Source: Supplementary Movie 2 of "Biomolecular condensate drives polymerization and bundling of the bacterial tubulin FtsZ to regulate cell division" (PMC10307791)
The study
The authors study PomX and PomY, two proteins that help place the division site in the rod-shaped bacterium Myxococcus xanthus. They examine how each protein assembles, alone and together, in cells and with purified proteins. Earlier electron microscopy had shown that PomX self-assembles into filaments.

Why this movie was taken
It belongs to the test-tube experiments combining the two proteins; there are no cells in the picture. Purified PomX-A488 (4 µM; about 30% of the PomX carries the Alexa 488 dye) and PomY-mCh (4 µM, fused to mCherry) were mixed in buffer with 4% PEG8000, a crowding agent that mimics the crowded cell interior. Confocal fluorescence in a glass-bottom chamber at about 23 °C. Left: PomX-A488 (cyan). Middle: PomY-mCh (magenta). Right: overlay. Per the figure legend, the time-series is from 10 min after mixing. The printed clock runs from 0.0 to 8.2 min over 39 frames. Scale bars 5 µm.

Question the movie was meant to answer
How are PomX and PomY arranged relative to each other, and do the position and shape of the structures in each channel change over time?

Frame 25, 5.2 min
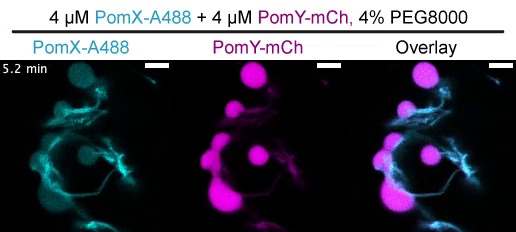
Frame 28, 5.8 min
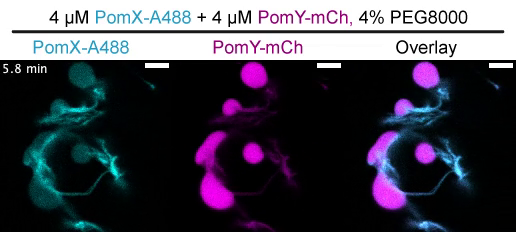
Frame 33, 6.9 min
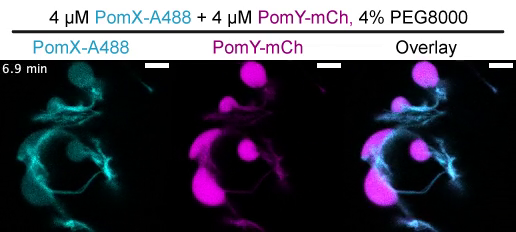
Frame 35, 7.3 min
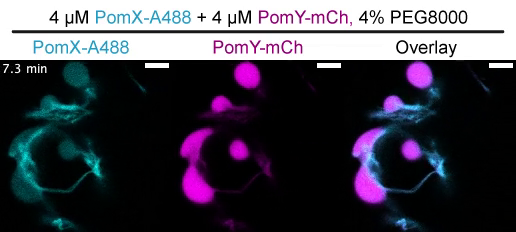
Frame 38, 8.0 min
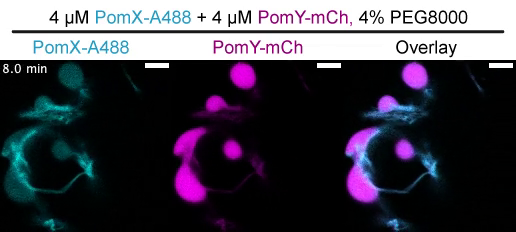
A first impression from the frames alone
PomY droplets that fuse on a PomX band settle as a lasting crescent instead of a sphere. In the frames, the two PomX-lined droplets bridge, lose their notch (frames 25-28) and stay a smooth crescent hugging the band for more than two minutes. The uppermost pair (frames 21-25), with PomX near only one side, fuses to a nearly round body. The outer arc of the crescent smooths while its tip stays drawn out, so the material still relaxes like a liquid and its outline looks close to equilibrium. Inference: wetting of PomX sets the final condensate shape, and the amount of filament contact tunes it. In a cell this would be a way for a scaffold to give a liquid-like cluster a non-spherical form.

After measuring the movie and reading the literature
Fused droplets hug a filament band, rounding slowly
In the one fusion on a filament band that this movie shows, two PomY droplets became a crescent still about twice as long as wide over three minutes later, while 9 of 9 tracked fusions without PomX rounded up in about 4 to 16 seconds; the crescent was still slowly rounding for most of the clip, and the paper already reports the elongation.

What is missing comes first. The claim that PomX wetting sets a final shape, tuned by the amount of contact, needs several fusions, a z-stack, longer recording and a mobility test inside the crescent. The movie offers one crescent in one plane, so equilibrium and tuning are untested.

PomY forms liquid-like droplets and PomX forms filaments. When a PomX bundle settles among PomY droplets, the droplets stick to it and deform. In the one fusion on the band, two droplets join at frame 24, the notch is gone by frame 27-28, and a smooth body with one concave, PomX-lined side remains to the last frame. Its outer edge becomes a circular arc to within 0.2 pixel, as expected of a liquid surface. Without PomX, 9 of 9 tracked fusions, of equal or smaller area, rounded to an aspect ratio below 1.1 in about 4 to 16 seconds. The crescent is still near 2 more than three minutes after joining on the movie clock.

Three results go against the first reading. The crescent kept rounding: after the notch vanished its length fell from 8.7 to about 7.9 µm and its outer radius from 9.9 to 5.4 µm, flat only in the last five frames, some cut by the panel edge. The uppermost pair is not a round control: it is roundest at frame 25 (1.10), then elongates to 1.19 with PomX at its flank. And a PomY/FtsZ body keeps an aspect ratio near 1.2 for about 17 minutes, so slow flow alone can preserve odd shapes.

Partial wetting remains the best explanation. Bending of the band is unlikely, because its radius is steady while the outer edge relaxes. Slowed flow from filaments inside the body is a serious co-explanation. In Supplementary Fig. 11, after 60 minutes, full-length PomY is irregular on PomX whereas a variant lacking its disordered region stays round; this links shape to PomX contact but fits either explanation.

The paper already states that PomY condensates fuse on PomX 'becoming more elongated over time', and Fig. 4e shows this very crescent. Its labels reach 15 minutes and the movie's 8.2, so durations are uncertain by about 1.8-fold. The extension to cells is not supported: full-length PomY clusters there are near-round, and later tomography finds PomX assemblies less spherical without PomY. What is left is a small rate comparison from one event.

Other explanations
1. Kinetic arrest: filaments inside the body or ageing make it a stiff or very viscous composite (about 40% as a substantial contributor; not exclusive). For: PomX runs through the lower part of the pair; rounding takes minutes instead of 4-16 s; a PomY/FtsZ body in Movie 3 falls from AR 1.35 to 1.2 and then stays at 1.18-1.22 for about 17 min; irregular bodies persist at 60 min in Supplementary Fig. 11. Against: the free edge becomes circular within a few frames; FRAP shows exchange on bundles.
2. The band bends or drags the droplets (about 7%). For: bundles sediment, and the field shifts at frames 19-22 and 33-36. Against: ridge radius is steady at 6.5-6.95 µm in frames 19-39, and the crescent forms between the shifts.
3. Optical-section, focus or coverslip effect (about 7%). For: single plane; the middle droplet's area falls late in the movie. Against: free droplets in the same plane were round before contact; PomY-only droplets round up.
4. Bleed-through or saturation (under 3%): outline measured in the PomY channel at thresholds 90-150; authors report only small PomY-to-488 bleed-through.

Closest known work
PMC10307791 (opened; source; nearest): same event and conclusion, no measurement. Left as new: only the rate comparison, from 1 crescent against 9 tracked free fusions.
PMC11725790 (opened, passages): same group, cryo-ET in cells; restates in vitro wetting but finds PomY embedded in the PomX meshwork, and assemblies without PomY more elongated and less spherical. Speaks against a shape role of PomX wetting in cells.
PMC13308056 (opened, passages): TPX2 and BuGZ condensates wet and bundle microtubules by capillary forces, with theory; same physics, different proteins, not fusion shape.
PMC9106579 (opened, passages): adhesion of stress granules to microtubules; elliptical granules match gaps in the network; no fusion on a band.
PMC10367440 (opened, one short passage returned): MAP65/PRC1 condensates, liquid at first and able to gel; relevant to the arrest rival.
PMC8924231 (not opened, abstract only): maturation against coalescence shapes aged condensates.
PMC13039813 (not opened, abstract only): actin bundling changes droplet shape from inside.

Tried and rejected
Threshold 165 gave a noisy crescent aspect ratio (2.1-3.5) because the cut wanders through the dimmer PomX-filled strip; replaced by a neck cut at 90, 120 and 150, where the last frames at 150 are still scattered (AR 1.9-2.8). A first script failed on an import, a first neck finder crashed. An early comparator measurement cropped off the uppermost droplet; redone in a check. A broad scan of Movie 1 returned mostly timer text and single droplets; redone for a box and then for all candidate fusions. Movie 1 traces have gaps, and one event (file frame 669) jumps between droplets before it is followed to round. Outer-arc radii before frame 27 are meaningless because of the notch. The inner-edge radius is scattered (5.1-7.9 µm), so no contact angle was attempted. Literature searches found wetting and bundling work but no identical case.

